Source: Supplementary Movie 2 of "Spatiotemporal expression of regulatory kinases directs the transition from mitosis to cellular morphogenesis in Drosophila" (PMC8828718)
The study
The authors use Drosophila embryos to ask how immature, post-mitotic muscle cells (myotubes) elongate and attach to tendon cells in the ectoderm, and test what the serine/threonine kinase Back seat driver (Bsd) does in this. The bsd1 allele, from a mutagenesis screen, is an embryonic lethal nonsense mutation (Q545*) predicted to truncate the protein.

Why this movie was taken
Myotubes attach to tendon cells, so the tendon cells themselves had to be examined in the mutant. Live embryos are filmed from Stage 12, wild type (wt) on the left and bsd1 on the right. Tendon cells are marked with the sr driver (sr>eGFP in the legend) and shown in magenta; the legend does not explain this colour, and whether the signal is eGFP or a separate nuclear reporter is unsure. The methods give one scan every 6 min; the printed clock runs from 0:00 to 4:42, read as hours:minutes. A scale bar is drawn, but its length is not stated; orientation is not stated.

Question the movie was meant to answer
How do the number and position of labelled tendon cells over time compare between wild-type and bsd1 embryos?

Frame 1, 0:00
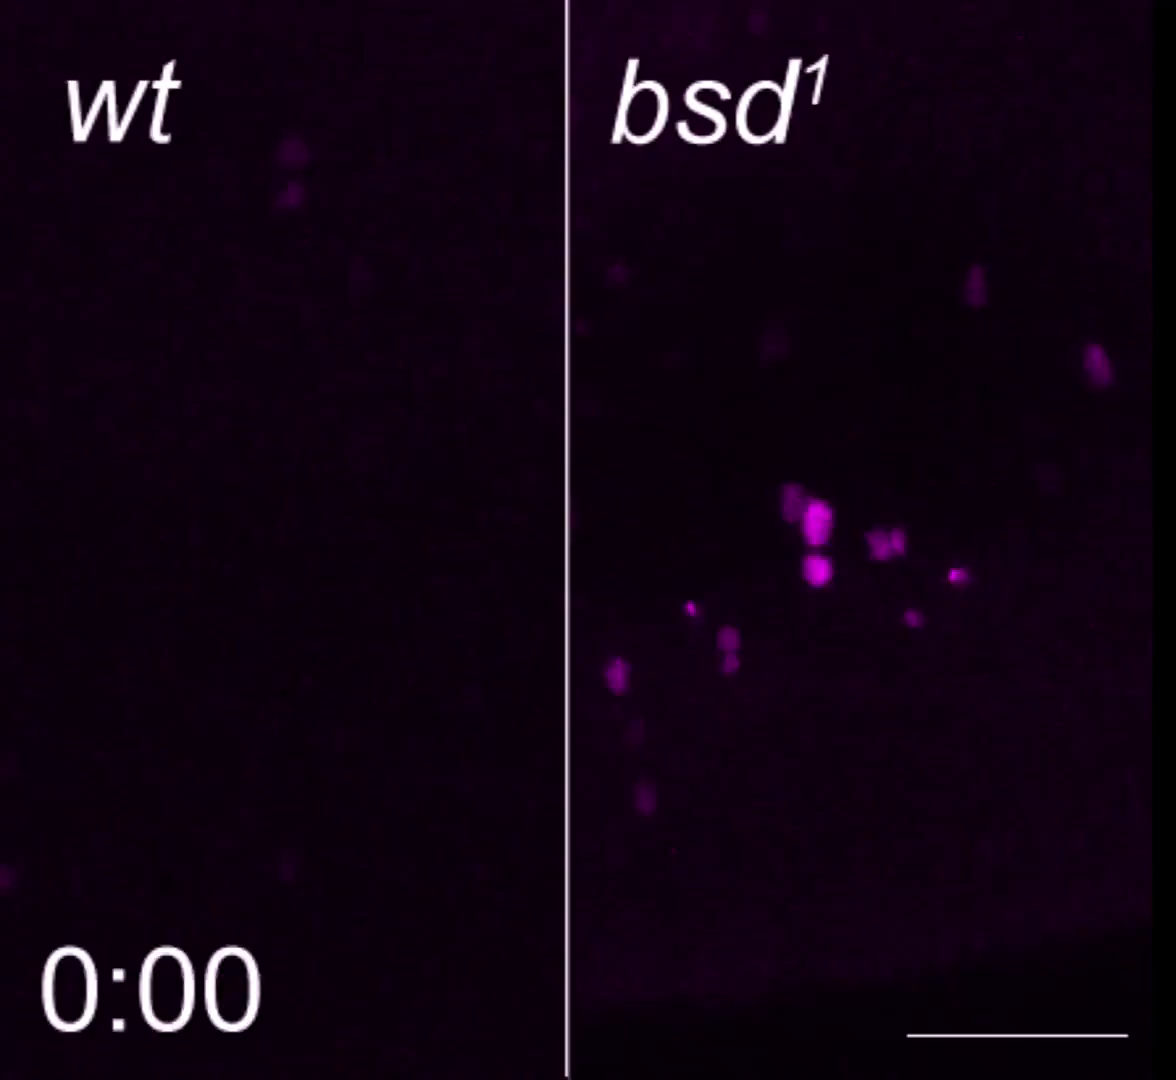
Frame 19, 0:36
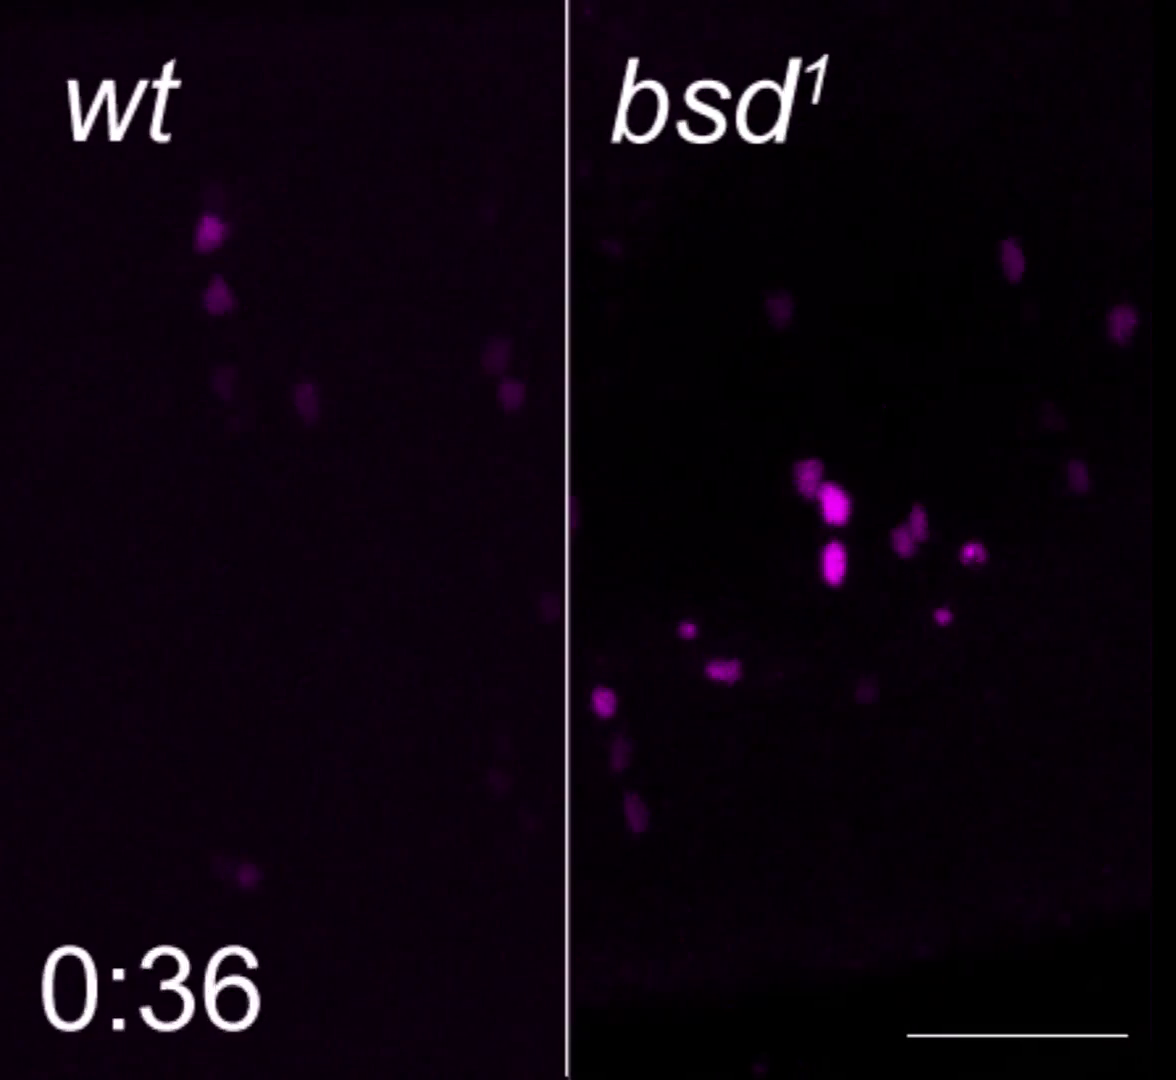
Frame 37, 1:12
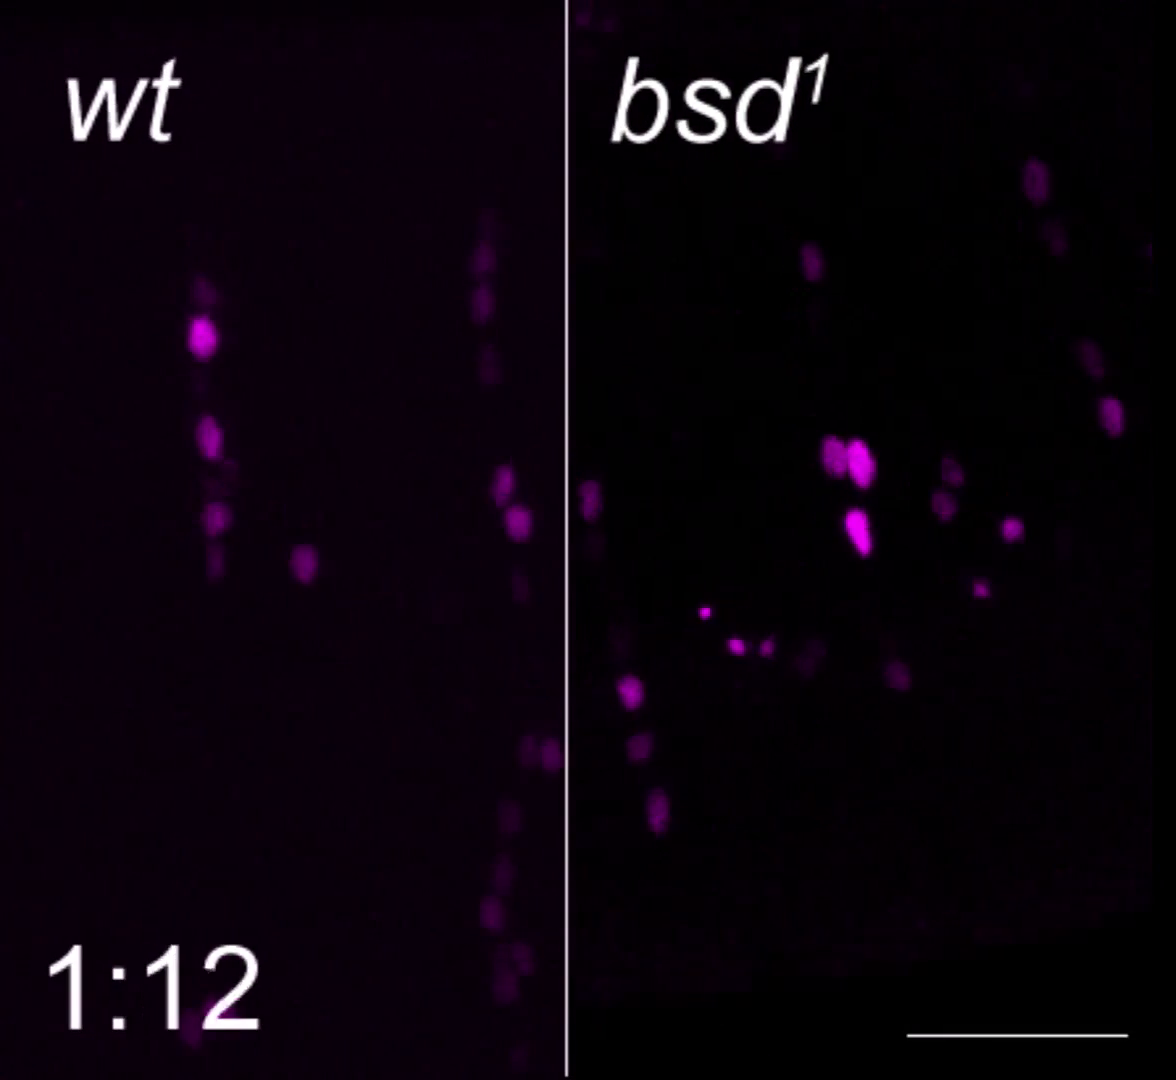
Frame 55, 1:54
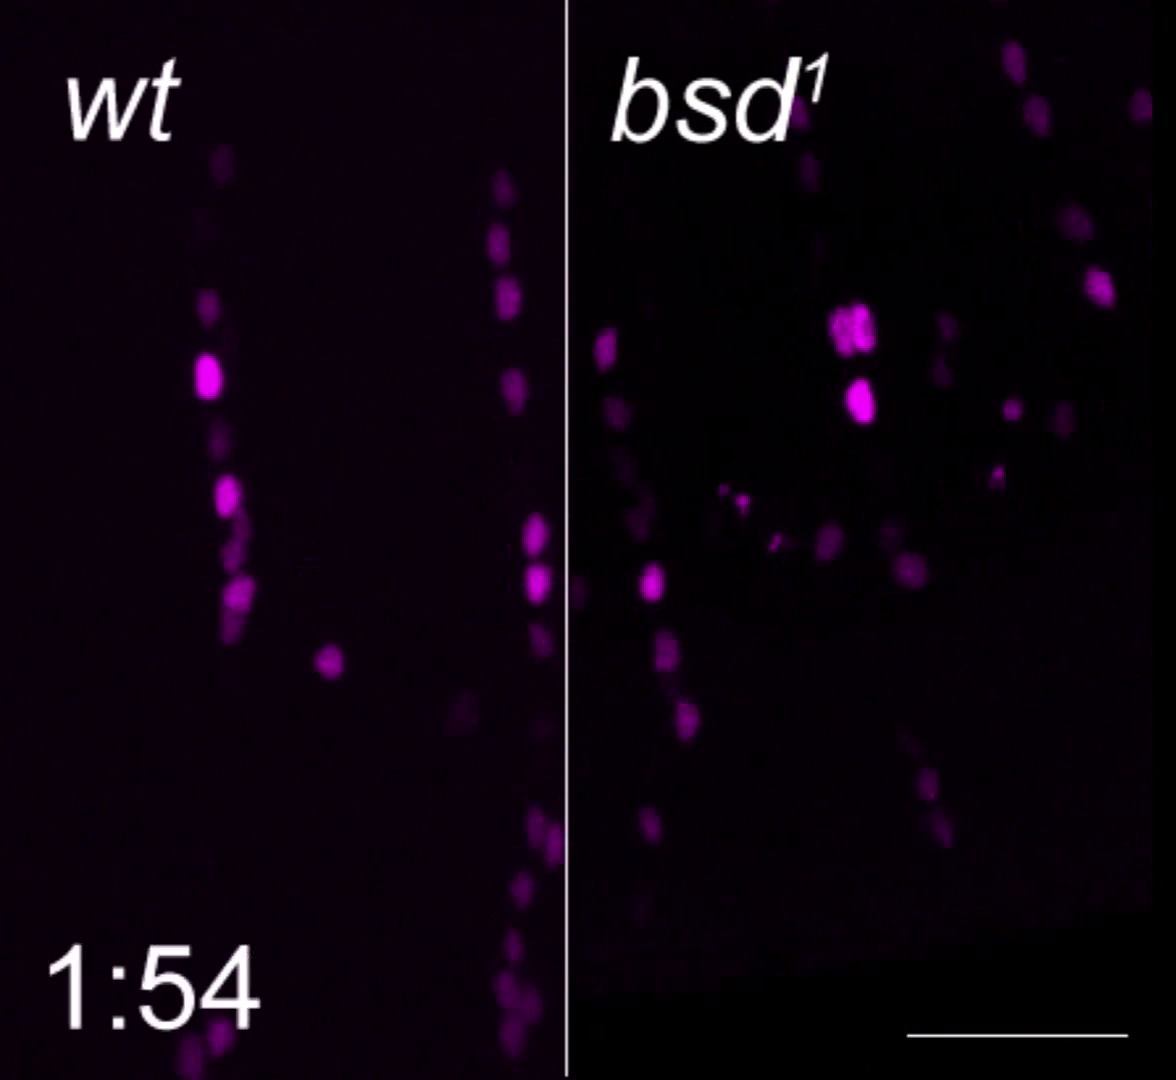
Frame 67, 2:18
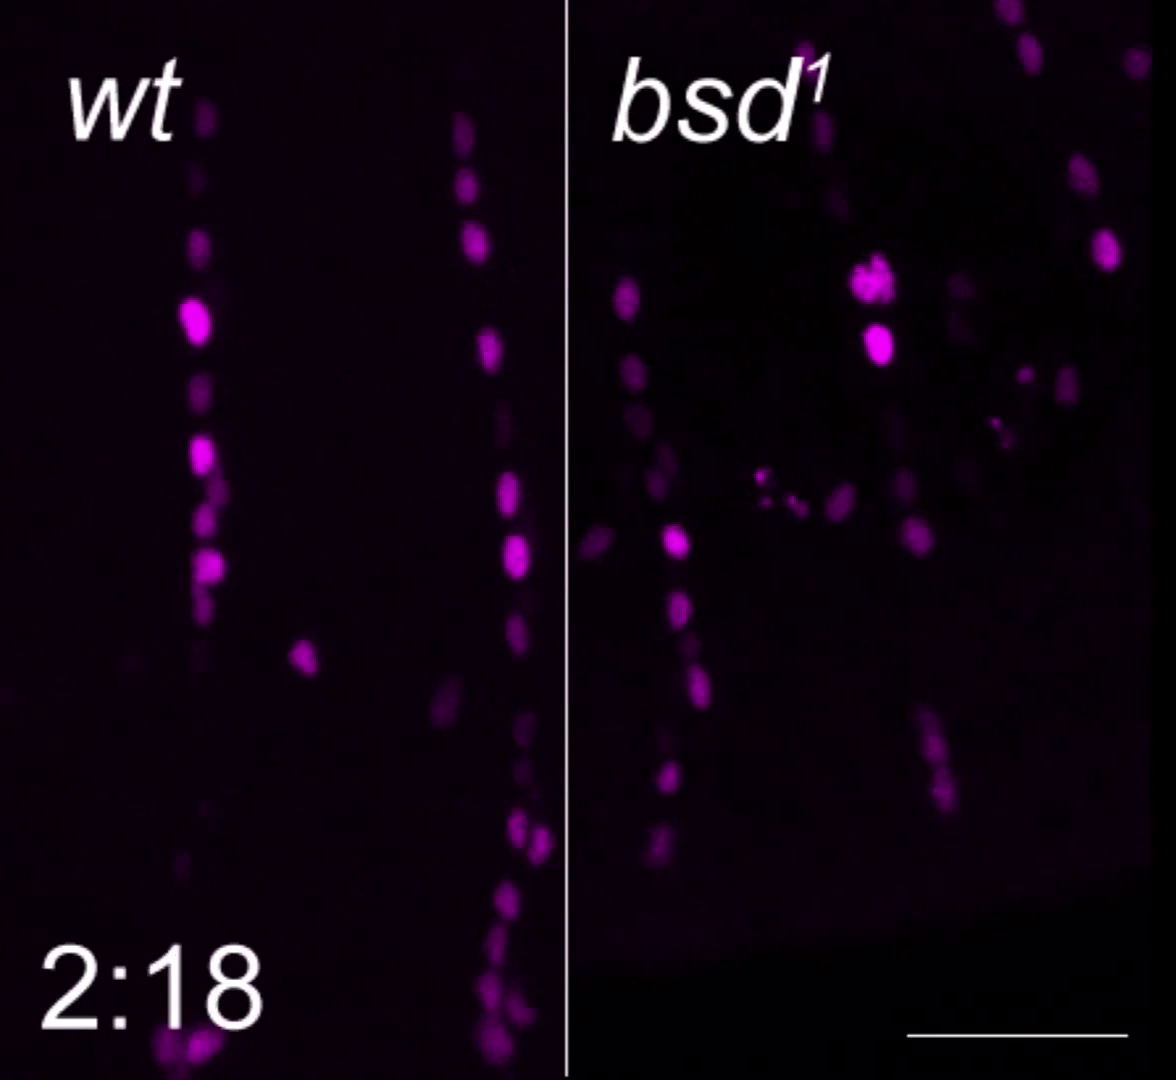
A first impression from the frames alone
Fragmenting bodies occur in two successive segments at similar positions, in the band that should hold intersegmental tendon cells. Seen in frames: from 0:00 two clusters of small bright bodies lie one on each side of the middle file, roughly one segment apart, and both shrink or fragment. Wild type shows no comparable bodies. At 4:42 the interval between the first two bsd1 files contains only such dots where the wild-type interval has a group of full-sized cells; the next mutant interval has both dots and full-sized cells. Inference: the segmental repeat suggests death at a set position rather than random debris. Either some intersegmental sr-positive cells die when Bsd is lost, or a normal death event is simply captured only in the mutant field. The mutant was already ahead in reporter signal, so a staging difference could hide an earlier equivalent in wild type.

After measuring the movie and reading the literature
Dying-cell-like debris in two neighbouring mutant segments
In the one filmed fly embryo lacking the kinase Bsd, small bright bodies that break up like dying cells sit at similar places in two neighbouring segments and are absent from the one filmed normal embryo, but no death marker or further embryos were tested, so neither cell death nor a role for Bsd is shown.

No death marker, replicate embryo, staged sibling or rescue is available in these files, so cell death and any role of Bsd are untested. What is seen comes from one bsd1 and one wild-type embryo.

In bsd1, small bright bodies lie on each side of the middle file of tendon-cell nuclei, in 2 of 2 intervals, from 0:00. In the left interval a doublet splits, the pieces divide unevenly and rearrange between scans, and a few dim specks remain at 4:42. The right cluster breaks up later. Their small area separates them from nuclei: 196 of 1627 mutant detections fall below 260 px, repeat sightings of a few bodies, against 0 of 1531 in wild type. Mutant bodies pasted into wild-type frames were recovered 205 of 212 times at full brightness and 188 of 219 at half, but only 125 of 211 at one third, so dim debris could be missed. Wild type offers only one complete interval.

The clusters lie 242-276 px apart, about one file spacing, near the middle of the segment. This rests on two segments. The left cluster keeps its place relative to one neighbouring nucleus within about 55 px over the last three hours.

The likely identity is debris of cells that carried the sr reporter, inferred from form. In normal embryos epidermal apoptosis is commonest in mid-segment, where survival signalling is weakest. A similar position in two segments is thus expected of ordinary death too.

The link to a missing tendon group fails in half the cases: the left interval has debris and no mid-segment group, but the right has debris and formed about five to six full-sized cells. Segment type, focus or delay could explain the empty interval.

By detection counts the mutant may be up to an hour ahead. Its debris lasted 4:42, so matched debris should have appeared in later wild-type frames, unless gain or field hid it. The wild-type half was added at review and differs in brightness and segment spacing. Movie 1, which marks muscle, shows a few such bodies in bsd1 and specks in wild type; its automatic count ran the other way and was mostly noise.

The paper calls tendon cells normal and does not mention the bodies. It reports high ectodermal Bsd, so an ectodermal survival role remains possible at about 12%. The test is cleaved Dcp-1 with Stripe in staged sibling embryos, counted per A2-A7 hemisegment, with ectodermal and mesodermal rescue. Equal mid-segment counts in wild-type siblings would make the finding ordinary.

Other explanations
(a) Normal mid-segment apoptosis, or a sick or photodamaged embryo: fits known biology, and similar positions in only two segments can be chance. Favoured cause, about 55%.
(b) Staging as the reason wt is clean: bsd1 shows 16 detections at 0:00 (a few of them debris), reached by wt at about 1:06, so bsd1 may be up to 1 h ahead. Debris lasted the whole 4:42, so it should show in later wt frames; gain and field differ, so not excluded. This is a part of (a), about 15%.
(c) Stationary phagocyte holding corpses: rearranging fragments fit; no marker. It concerns where the debris sits (about 25%) and is compatible with death. A roaming macrophage is disfavoured by the small displacement.
(d) Reporter aggregation or small living sr-positive cells: about 15%; splitting argues against, not excluded.
(e) Autofluorescent particles or compression artefact: about 10%; splitting, fading and motion with the tissue argue against.
(f) Empty first interval because of segment type (thoracic/A1), focus or delay, not death: orientation not stated; about 60% for the missing group.

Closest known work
Nearest, opened: PMC6231689. Wild-type embryonic epidermal apoptosis is rare, commoner in mid-segment than near segment borders, and increased when EGFR signalling is low, from stage 11. Same: mid-segment position and stage. Differs: fixed cleaved Dcp-1, no stripe-driven reporter, no bsd. Left as new: live persistence of mid-segment debris carrying the sr reporter in one bsd1 embryo.
PMC10151533 (opened): tendon development review; Vein/EGFR acts in tendon differentiation; no embryonic tendon-precursor death in the passages searched.
PMC3948951 (abstract only): CG8878 (bsd) mutations alter gene silencing.
PMC4058086 (abstract only): related kinase Ballchen keeps germline stem cells.
PMC7612538, PMC10952863 (abstracts only): live corpse clearance in embryos, no tendon cells or bsd.

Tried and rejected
Automatic compact-spot count in Movie 1: nominally opposite (wt 121, bsd1 43), noise dominated, not used. Landmark tracking: several tracks swapped nuclei (file1_beside; g2a and g2b merge); only x positions of the files and one steady nucleus used. First-frame intensity of bodies against nuclei: some masks missed their targets (negative value), not used. Missing group as proof of death: rejected, since 1 of 2 intervals with debris formed its group. Stage offset as full explanation: weakened, not excluded.

